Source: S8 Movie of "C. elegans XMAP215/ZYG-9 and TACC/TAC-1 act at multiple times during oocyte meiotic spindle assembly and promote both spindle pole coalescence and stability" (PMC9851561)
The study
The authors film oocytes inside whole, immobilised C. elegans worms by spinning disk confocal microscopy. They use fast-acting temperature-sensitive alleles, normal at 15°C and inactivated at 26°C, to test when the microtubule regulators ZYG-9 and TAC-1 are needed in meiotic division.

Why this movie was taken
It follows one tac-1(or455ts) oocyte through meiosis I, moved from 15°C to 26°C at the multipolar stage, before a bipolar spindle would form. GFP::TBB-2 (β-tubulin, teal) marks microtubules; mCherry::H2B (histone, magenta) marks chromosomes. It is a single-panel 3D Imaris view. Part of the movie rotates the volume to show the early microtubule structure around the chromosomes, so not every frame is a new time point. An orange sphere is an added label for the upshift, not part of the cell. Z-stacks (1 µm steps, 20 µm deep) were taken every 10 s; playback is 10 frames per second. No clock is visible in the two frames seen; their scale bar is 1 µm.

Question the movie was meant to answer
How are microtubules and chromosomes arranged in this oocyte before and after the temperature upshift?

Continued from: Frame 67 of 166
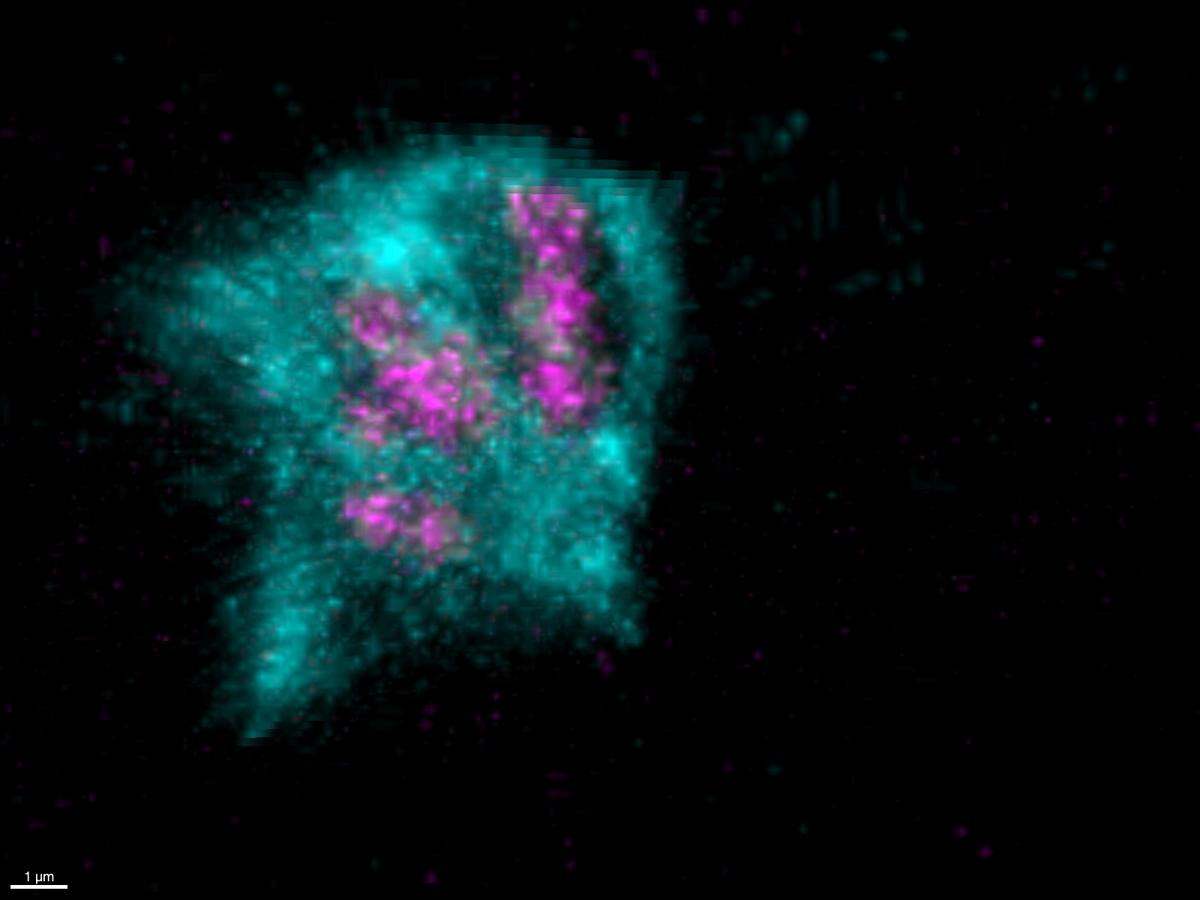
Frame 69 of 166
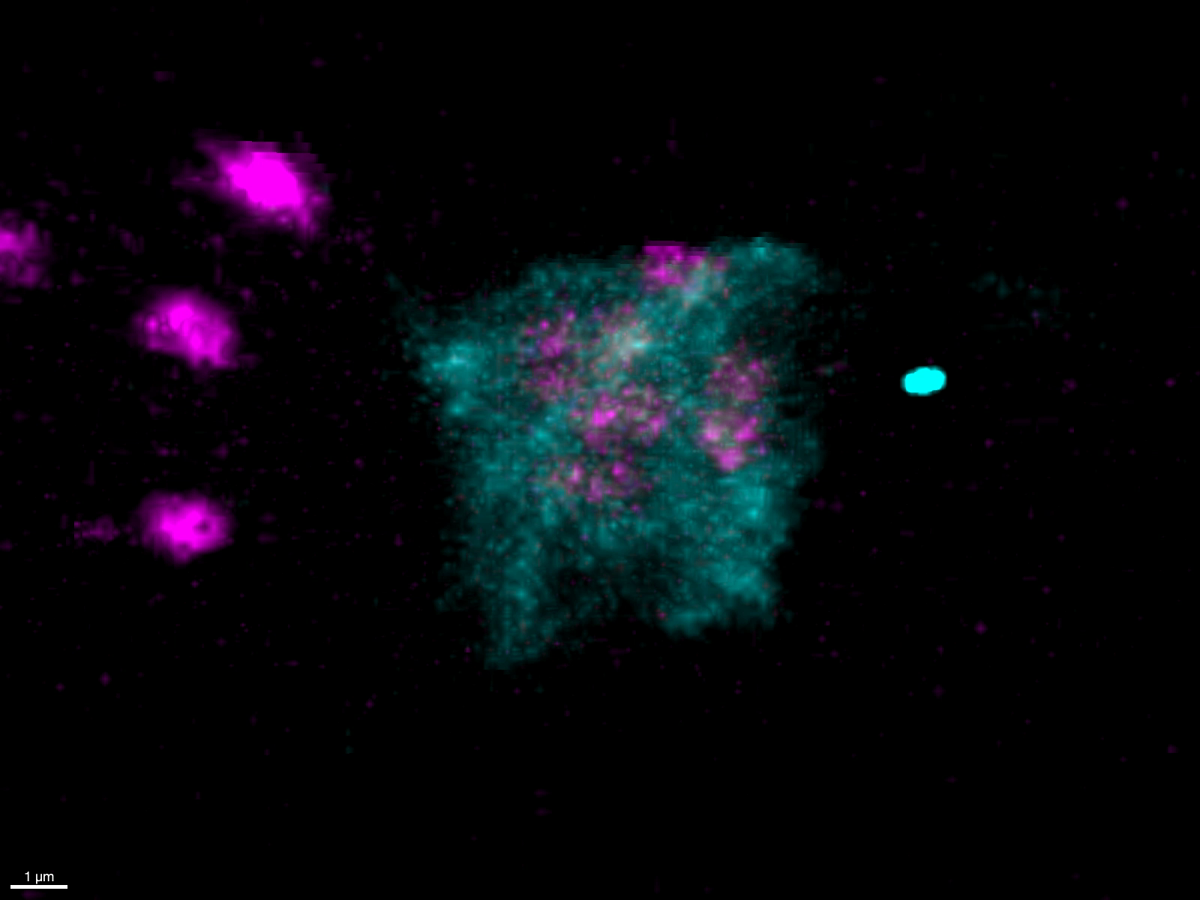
The oocyte remains multipolar. GFP::TBB-2 projects from the left, both lower corners and the upper right of the array, with no two poles dominating. The bivalents have not aligned: the upper and right-hand ones separate again, while the lower one draws close to the central group. These opposite shifts fit the array turning, so the earlier column was a passing alignment rather than an early plate.

At the last step, the array shrinks by about a quarter, together with most bivalent spacings, and dims. This looks more like a jump in view or scale than sudden spindle contraction or microtubule loss.

Compact, intense mCherry::H2B bodies about 1.5 µm across also appear outside the array, without microtubules around them. They are probably sperm nuclei, which would place the oocyte near or in the spermatheca, not chromosomes it has shed. The detached, saturated tubulin-channel spot is unidentified and not a spindle pole. No orange upshift label is visible.

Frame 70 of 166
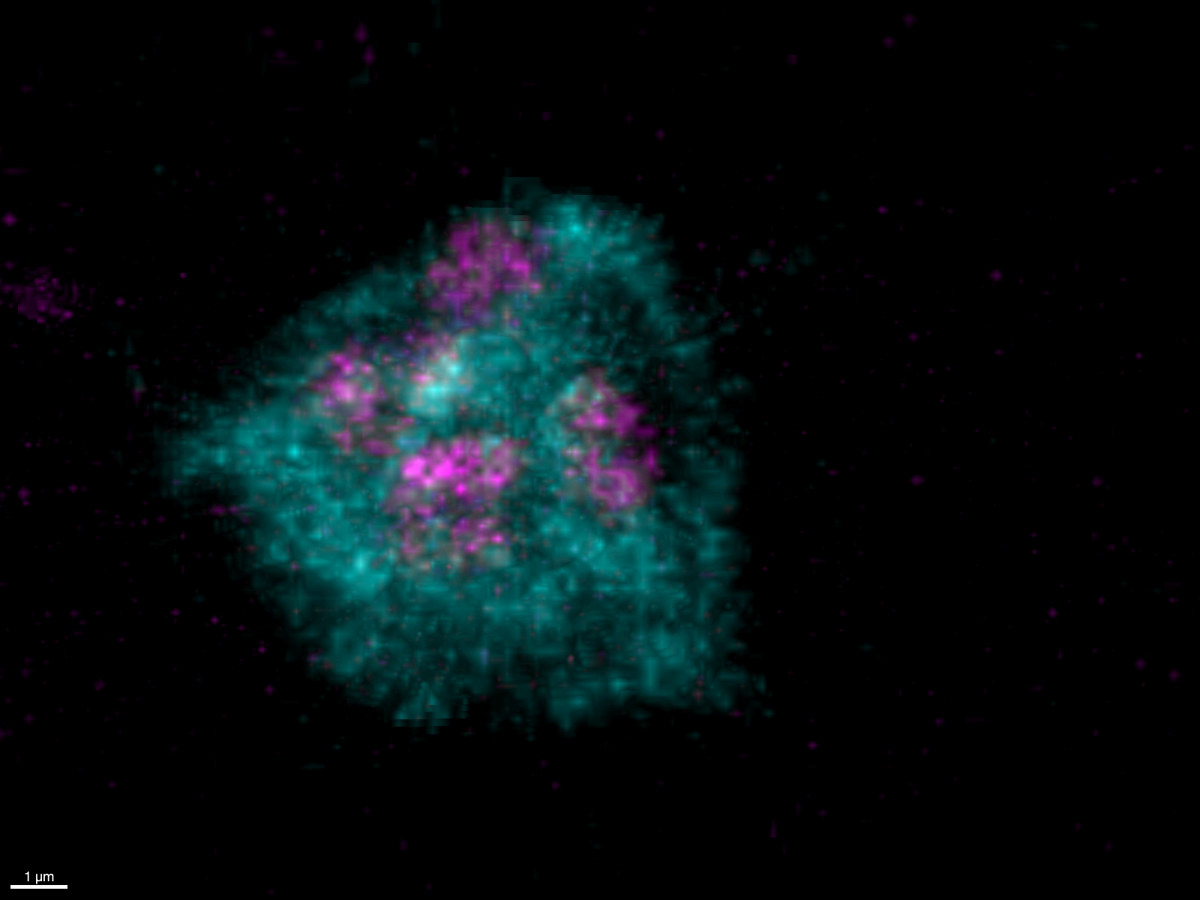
The oocyte remains multipolar, with its bivalents still spread through the microtubule array and no metaphase plate. The array's return to about 10 µm across, as the bivalents also grow and move farther apart, supports reading the previous shrinkage as a change of view or scale. Spacing grows more across the array than along it, so the view has probably tilted too. The top bivalent, previously cut by a straight edge, now appears whole.

GFP::TBB-2 still tapers to a point beyond the left bivalent and is dense beside the top one. The two lower projections now merge into a broad base, which could reflect pole remodelling but is as easily explained by tilt. A bright tubulin patch persists between the top, left and central bivalents, probably microtubules overlying a sixth bivalent.

The probable sperm nuclei largely vanish, most likely because they are now outside the displayed volume. No upshift label is visible.

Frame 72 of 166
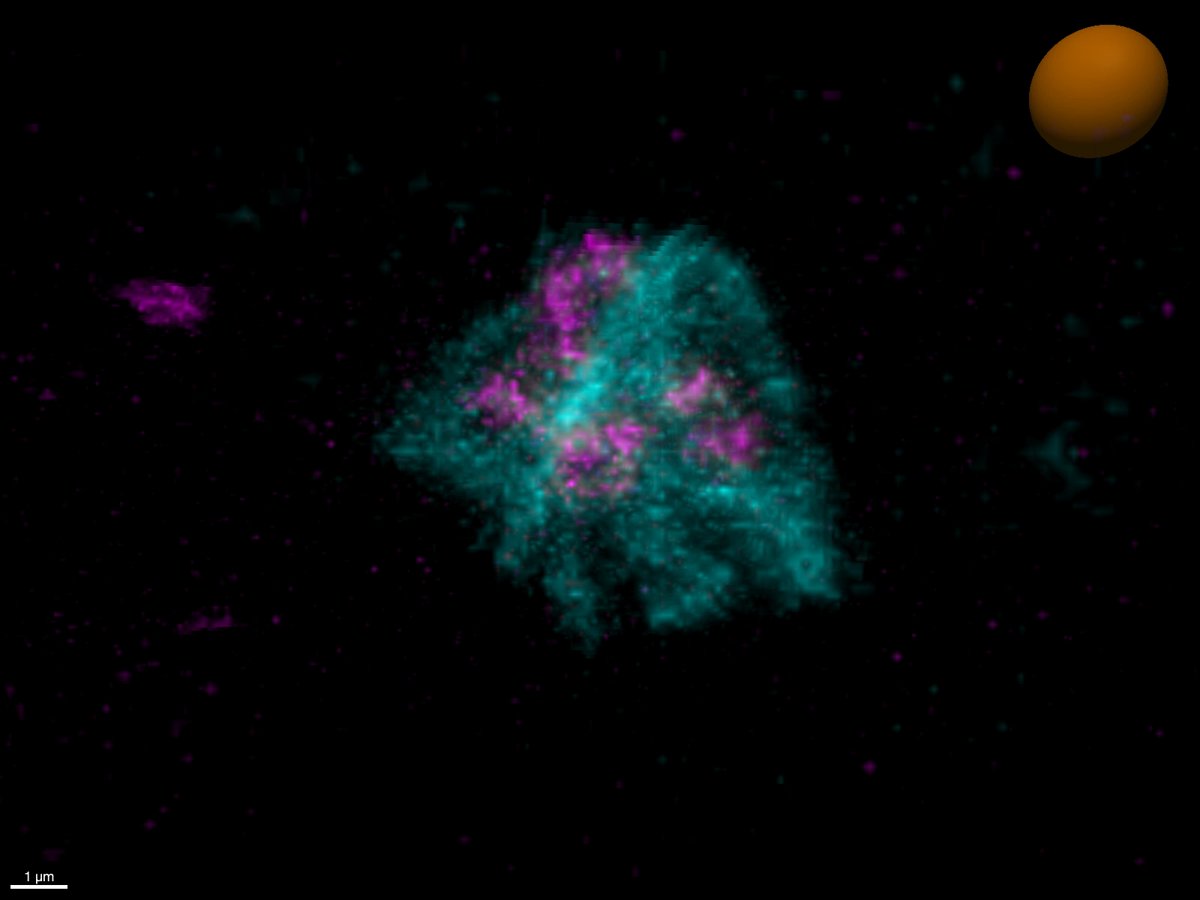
The oocyte reaches the upshift while still multipolar: the orange label now marks the move to 26°C, from which TAC-1 should lose function. The GFP::TBB-2 foci already present therefore formed at 15°C and are the baseline, not an effect of the upshift. At most a few tens of seconds of inactivation could have passed, so I would not attribute these changes to TAC-1 loss.

The broad base seen before separates into distinct lower projections over two successive frames, while the left taper and upper-right mass persist. Bundles may be regrouping through crosslinking and sliding, although tilt could also reveal them. The bright internal patch now appears as a tract between the central and top bivalents, with an mCherry::H2B body at its side; this weakens my reading of microtubules simply overlying a sixth bivalent.

The bivalents remain spread, with no metaphase plate. The array's drop to about 8 µm accompanies smaller bivalents, so it probably reflects view or scale rather than contraction.

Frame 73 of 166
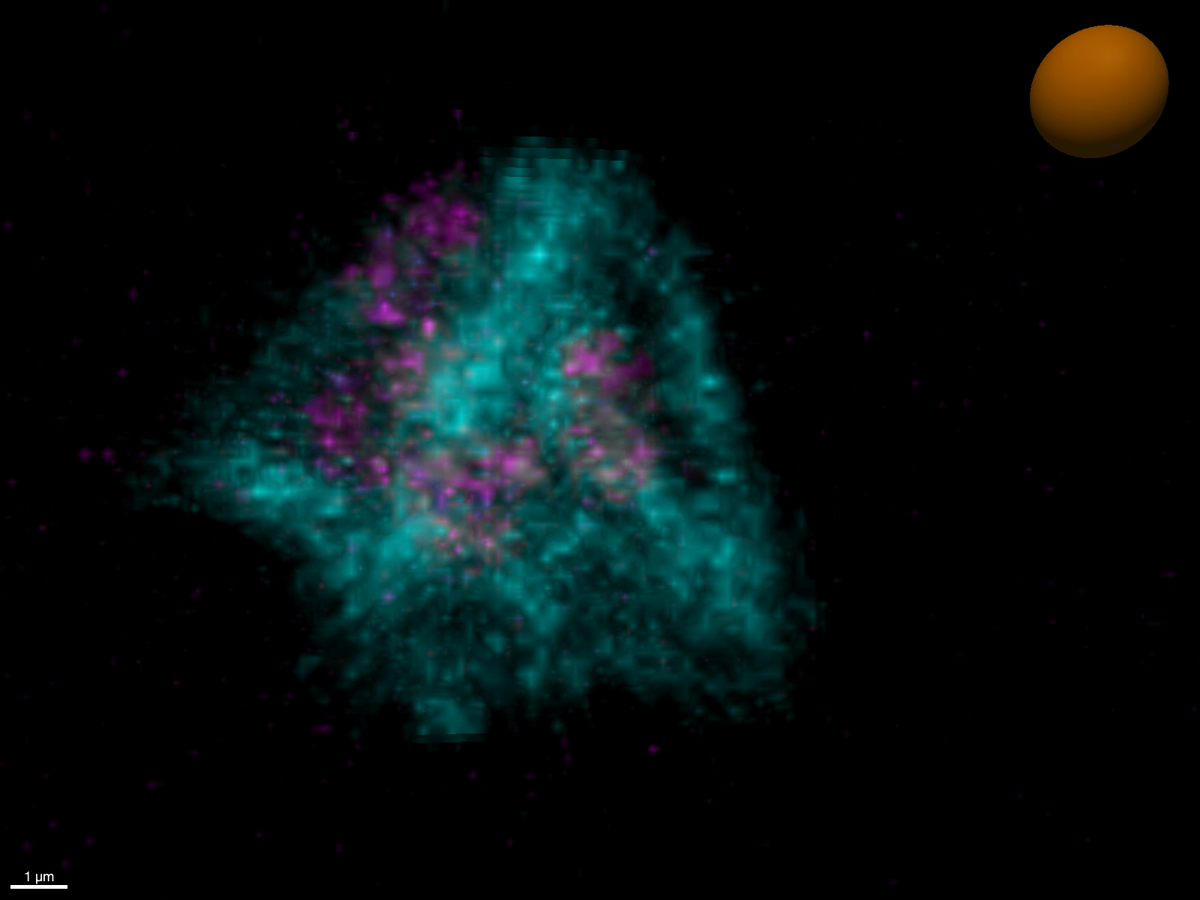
The oocyte is still multipolar, and its bivalents remain scattered through the microtubule array rather than forming a plate. GFP::TBB-2 still tapers beyond the left bivalent, while denser tracts run toward the upper apex and lower right, so no two poles dominate. The array jumps to about 12 µm across, but the bivalents and most of their spacings enlarge with it. One frame therefore probably shows another change of view or scale, not a burst of microtubule growth. The right-hand pair of mCherry::H2B bodies also turns from side by side to nearly stacked, as tilting would produce.

The tract between the top and central bivalents persists but looks broader and more diffuse. The lower projections merge again into a broad base, so their separation after the upshift label appeared was not stable bundle regrouping. TAC-1 may be losing function at 26°C, but nothing here shows an effect yet.

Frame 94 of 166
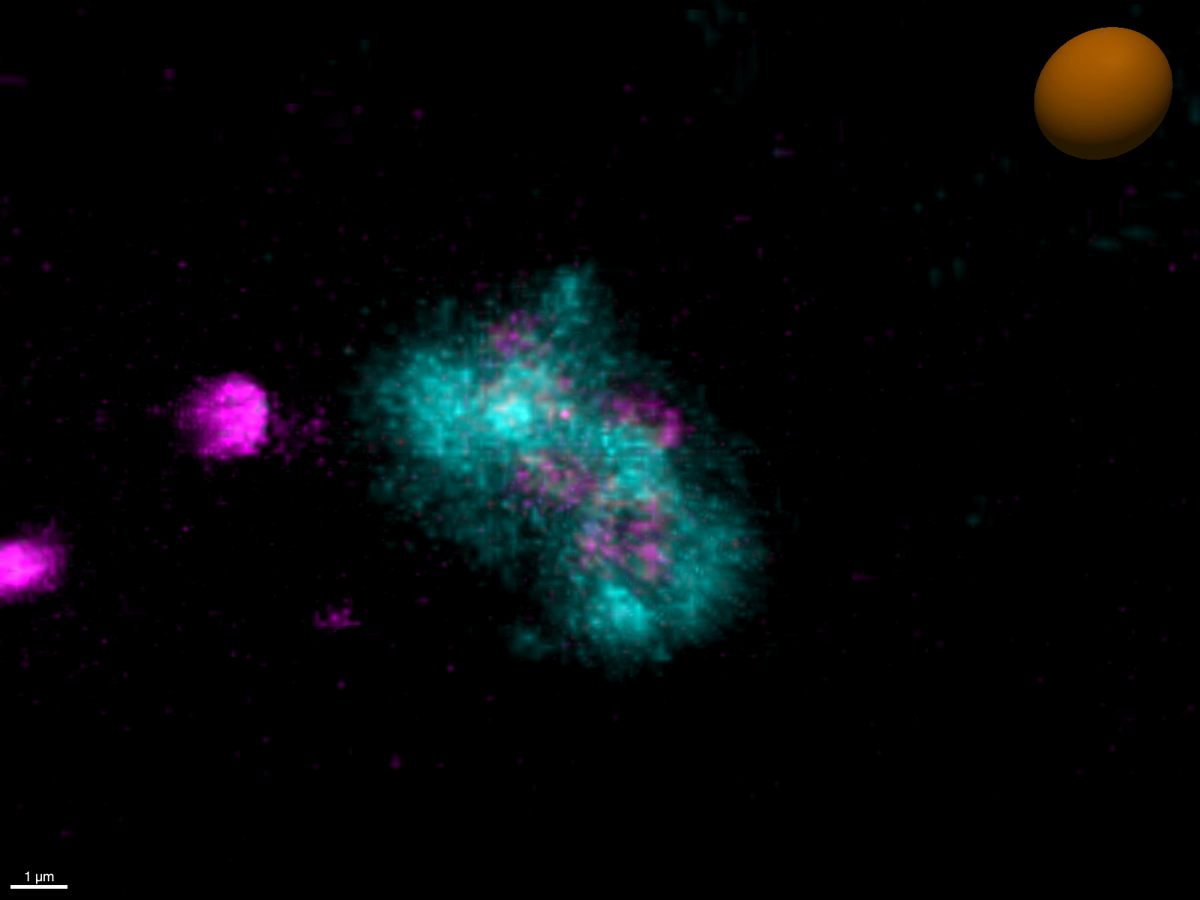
The oocyte is condensing its multipolar array into a more compact, elongated one, so pole remodelling continues after the upshift. At first GFP::TBB-2 extends as a left arm, an upper arm and two lower projections. The lower two then become one broad end and stay so, probably as crosslinkers and motors draw bundles together. By the end, two dense masses lie toward opposite ends of an array about 9 by 5 µm, but a small projection still sticks out near the upper end. This could be partial coalescence toward bipolarity, or a multipolar array seen edge-on.

The bivalents lie somewhat closer together but are strung along the array's length, so they have not formed a metaphase plate across it. About 3.5 min have probably passed, ample time for TAC-1 to be inactivated. A control oocyte upshifted at the multipolar stage in the same study already had two opposed ends with most chromosomes gathered between them by about 3 min, so this array looks late, although the two oocytes may not have been upshifted at exactly the same point. The intense mCherry::H2B bodies return and shift independently of the array, supporting sperm nuclei.

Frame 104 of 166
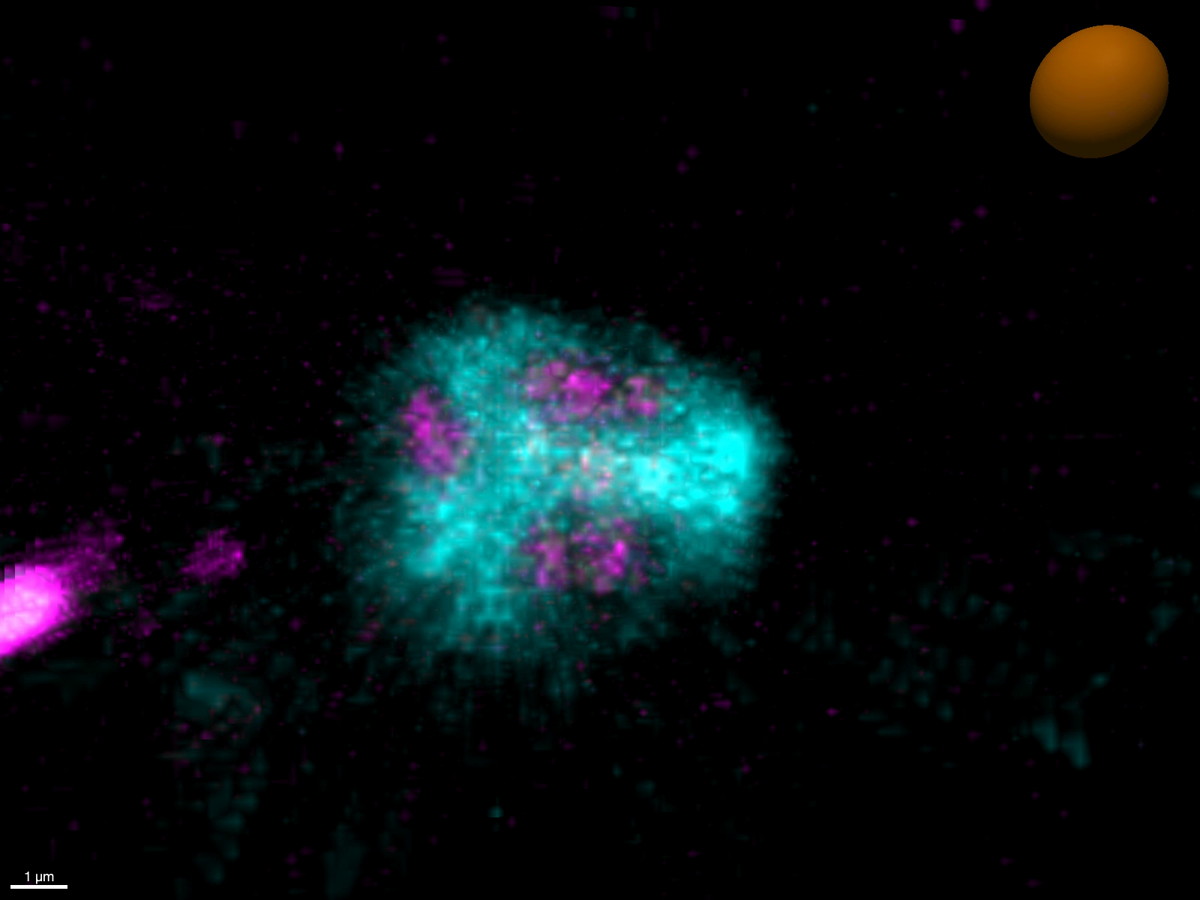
The oocyte is still multipolar, about 5 min after the upshift if each frame is 10 s. This weakens my reading of partial coalescence toward bipolarity, because the elongated two-ended array first curves, then becomes roughly triangular. GFP::TBB-2 next resolves into three dense corners, and by the end one strong focus on the right faces a broad, diffuse opposite side. Tilt could have hidden the third corner, but foci are probably also merging and reopening as motors and crosslinkers regroup bundles.

The bivalents, strung along the array before, now lie around a central microtubule tract: one on the left, groups above and below, and a fainter body centrally. They have formed no metaphase plate. A control oocyte upshifted at the multipolar stage in the same study was bipolar well before this time, and in other work knocking down TAC-1 or its partner ZYG-9 leaves foci among the bivalents and impairs pole coalescence [PMC7328010]. The prolonged multipolar state is therefore probably an effect of losing TAC-1, though one oocyte cannot prove it.

Many dimmer mCherry::H2B bodies briefly surround the array, then mostly disappear. They are probably sperm nuclei entering and leaving the displayed volume, not bivalents ejected from the array, which keeps its own chromosomes.

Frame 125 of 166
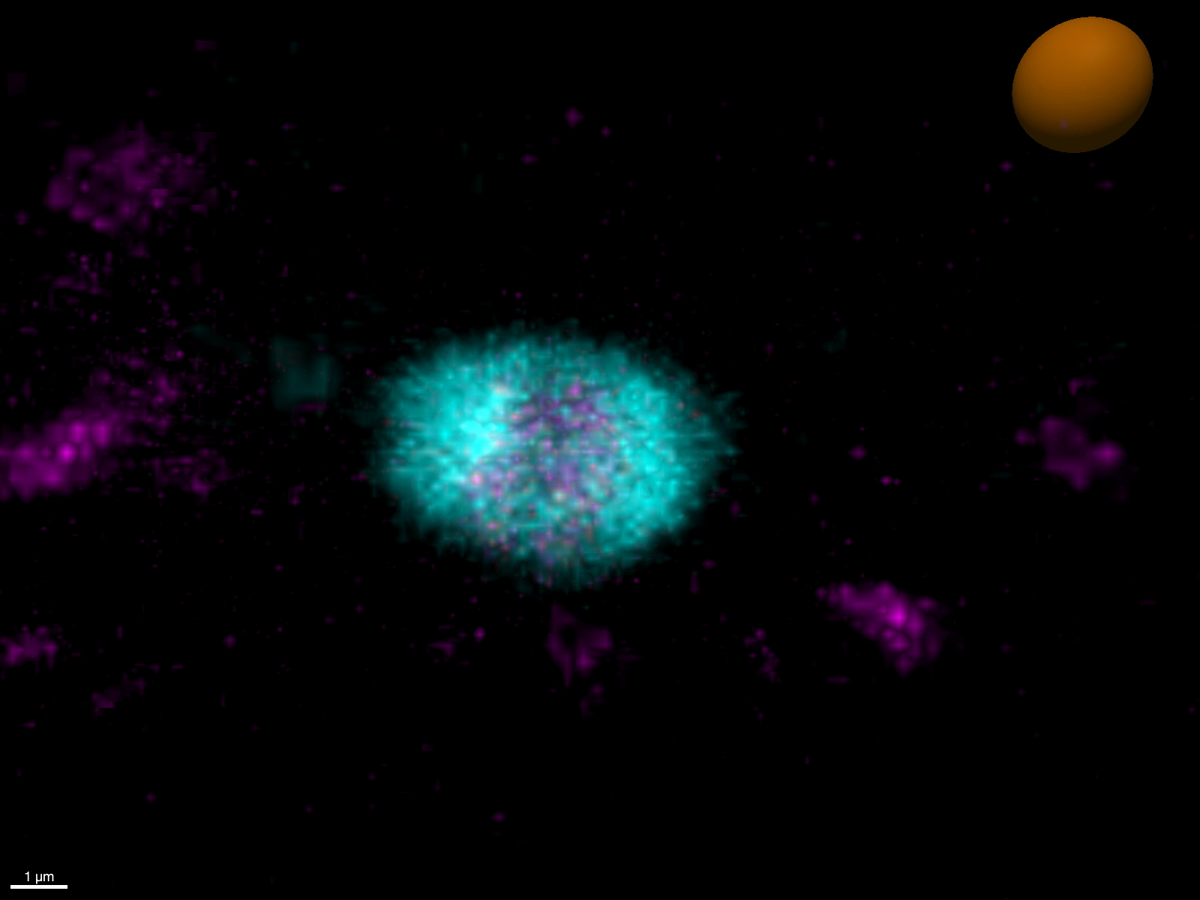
The oocyte is now drawing its multipolar array into a compact, roughly two-ended spindle, by about 9 min after the upshift at 10 s per frame. The array keeps three or more corners until about 6.5 min. Then, within about half a minute, the side foci give way to an elongated array with two tapered ends, and the bivalents pull together until their spread is roughly a quarter smaller. Crosslinkers and minus-end-directed motors are probably merging poles, while microtubules beside the bivalents help push them inward. A control oocyte upshifted at the multipolar stage in the same study had two ends within 1–3 min, so the poles coalesce late here, as loss of TAC-1 could cause.

The mCherry::H2B signal now fills a broad central band between two GFP::TBB-2 masses. This crude congression was absent from the earlier two-ended array, where the bivalents were strung lengthwise. Individual bivalents no longer resolve, and no two sets separate, so anaphase is not evident.

The array then shortens from about 7.5 to 6 µm and its ends become blunt, only about 2 min after becoming two-ended; the control stayed two-ended for several minutes first. Normal spindles shorten before anaphase, so the oocyte may be running on its usual schedule with little metaphase, but poor pole integrity or a change of tilt could also explain this. Extra poles could still be hidden in depth.

